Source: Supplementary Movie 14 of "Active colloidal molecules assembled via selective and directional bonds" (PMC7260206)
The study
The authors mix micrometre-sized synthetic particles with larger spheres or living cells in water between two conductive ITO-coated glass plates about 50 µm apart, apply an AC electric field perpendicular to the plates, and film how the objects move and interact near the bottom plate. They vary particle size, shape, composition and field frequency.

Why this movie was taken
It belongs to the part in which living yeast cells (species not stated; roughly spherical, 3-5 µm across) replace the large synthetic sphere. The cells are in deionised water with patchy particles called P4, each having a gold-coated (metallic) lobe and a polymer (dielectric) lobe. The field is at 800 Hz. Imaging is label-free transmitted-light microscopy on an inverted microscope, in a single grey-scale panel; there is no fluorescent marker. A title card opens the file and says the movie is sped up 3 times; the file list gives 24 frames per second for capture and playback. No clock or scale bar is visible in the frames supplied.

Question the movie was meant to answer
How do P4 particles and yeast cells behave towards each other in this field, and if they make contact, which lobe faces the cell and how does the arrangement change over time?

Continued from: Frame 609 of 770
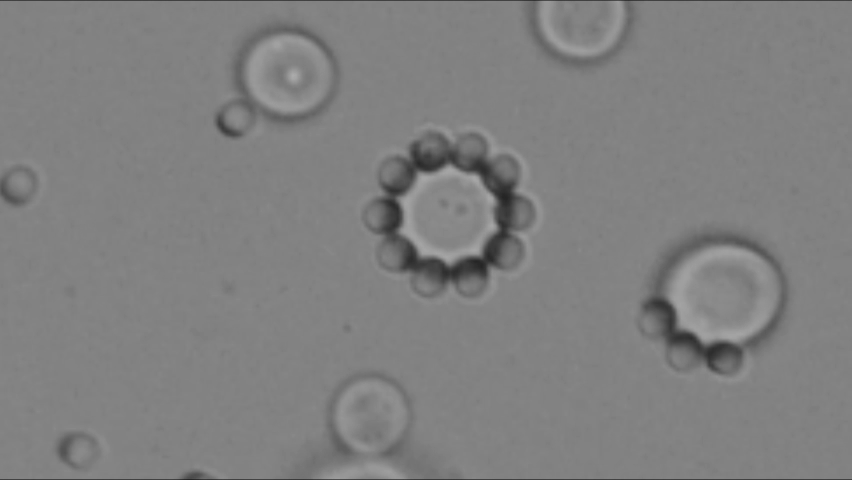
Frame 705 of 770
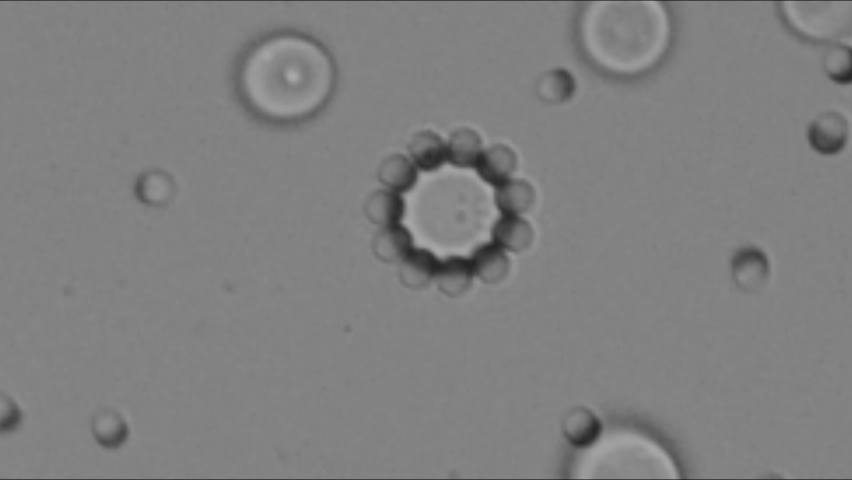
The yeast cell takes an eleventh P4, so ten was not its capacity. About 1.25 s of real time into the interval, several P4 crowd beside the ring while a small gap stands open on one flank; within the next 0.25 s eleven sit at the wall, and all remain for the next 10 s. They make room by closing up, nearly touching at about the same distance from the cell centre. If dark is gold, their gold lobes now form an almost continuous inner belt, probably because crowding limits sideways tilt. One P4 that touches the ring gold-outward leaves within about 2 s.

The crowded ring and its cell then turn as one body. Over about 9 s the ring advances some 47° clockwise with its pattern intact and the internal spots advance about 50°, with a pause partway, before both come to rest in the last 1 to 2 s. Losing the slack thus ends shuffling at once, but rotation only later.

The second cell's row breaks up within 0.75 s. It slows while two or three P4 still sit spread around its wall, as expected if opposing pulls cancel. A later P4 presses its darker lobe toward this cell for nearly 2 s. A short arc is evidently less stable than a closed ring.

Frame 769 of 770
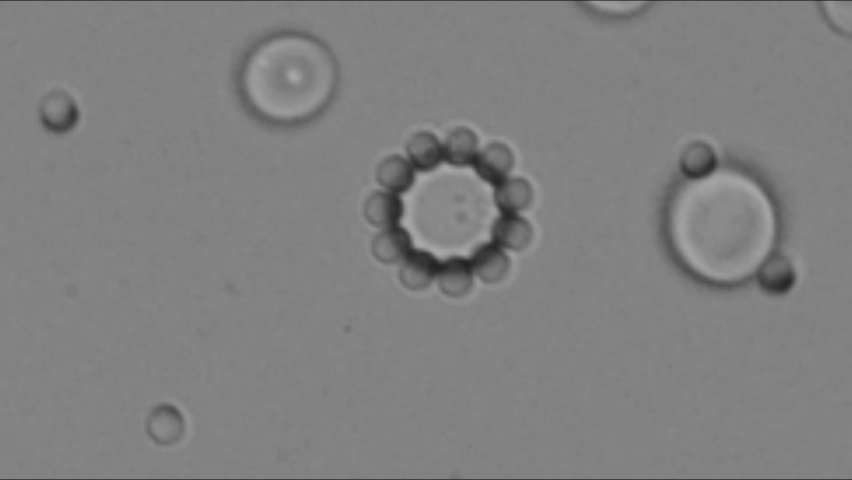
The yeast cell and its eleven P4 now appear locked together. Over about 8 s of real time no particle is gained or lost, the ring's pattern of darker and lighter particles barely shifts, and the cell's two internal spots hold their positions. Crowding has probably removed the slack that allowed sliding, and it may balance the sideways pushes that turned the cell. Three more P4 reach the outside in turn, at least two with the darker lobe outward, and each is gone within about 1.4 s.

The second cell loses the P4 pressing its darker lobe inward within 1.4 s, so if dark is gold, that pose alone does not secure binding; neighbours in a closed ring may help. This cell then moves about one particle diameter per second with no P4 visible, so towing is not required, as I had suggested, and flow must contribute. It roughly doubles its speed as two P4 appear at its wall, one probably dark-inward and one dark-outward, but the movie ends before their binding can be judged.

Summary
Yeast cells cannot swim, so the AC field supplies the motion. The field polarises each cell and the two-lobed P4 particles, and it probably also drives electrode flows that carry P4 to the cell wall. Times here are playback; real time is three times longer. At 4 s one round yeast cell has three mixed-pose P4 neighbours that hardly move; at about 4.3 s all P4 start darting, so the field was probably switched on then. The cell holds seven P4 by 8 s, nine by 11 s and ten by 13 s. The ring is held at the wall but moves along it, so its vacancy travels around the cell. While the ring is partial, the cell's two internal spots turn one way and back. From about 13 s they turn clockwise, mostly in step with the ring where the ring can be followed, nearly stalling at 22–24 s, for over two full turns by 29 s. An eleventh P4 joins at about 26 s; ring and spots then turn about 50° as one body and stay still to 32 s. P4 touching the ring's outside leave within seconds. Other cells get only brief visits, or a three-particle row near 25 s that breaks up.

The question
The movie answers this partly. P4 and yeast attract and make lasting contact: frames 193, 287, 317 and 705 show the ring growing without clear net loss. The darker lobe mostly faces the cell and neighbouring particles, clearest in frames 531 and 769. Dark is probably gold: in the paper's Movie 13, P1 particles described as binding by their dielectric lobe keep the dark lobe away from the yeast, and free P4 here swim pale lobe first, as gold-coated ellipsoids swim polymer-first (PMC8279480). So the metallic lobe binds, as the title card states. The arrangement goes from loose poses (97) to a mobile ring (291–581), then a crowded ring turning with its cell (621–690), then a static one (769). The limits are that only one cell holds a stable ring, and a dark-inward P4 left a second cell. There is no labelled field-off period, the still opening second is too short to serve as one, and no other frequency is tried, so the mechanism is untested.

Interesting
1. Only one cell keeps a ring, while a stationary neighbour gets no more than brief touches. Cells may differ in membrane integrity, wall charge or height above the electrode. The difference is clear but its cause is not, and P4 supply may contribute. Test with a viability dye, focal stacks and single-cell dielectric measurements.

2. The ringed cell's two internal spots turn at the ring's pace when the ring can be followed, pause with it, and stop with it a few seconds of playback after the eleventh P4 joins. A tilted ring probably rotates the cell, and crowding may slowly balance the tilts; the paper's Movie 15 describes P4 circling a saturated yeast cell only when their directions align. Early turning against a nearly fixed arc shows that slip is possible, and circulating contents could also move the spots. Confidence in cell rotation is fairly high for the late movie. Test by labelling bud scars or wall patches and tracking them with individual P4 at a higher frame rate.

3. The larger cell and its smaller companion stay in contact while drifting and turning (frames 291–531). They could be mother and bud, or adhering cells, perhaps held by field-induced attraction. Confidence in either is low. Test with a wall stain for a bud neck, and by switching the field off.

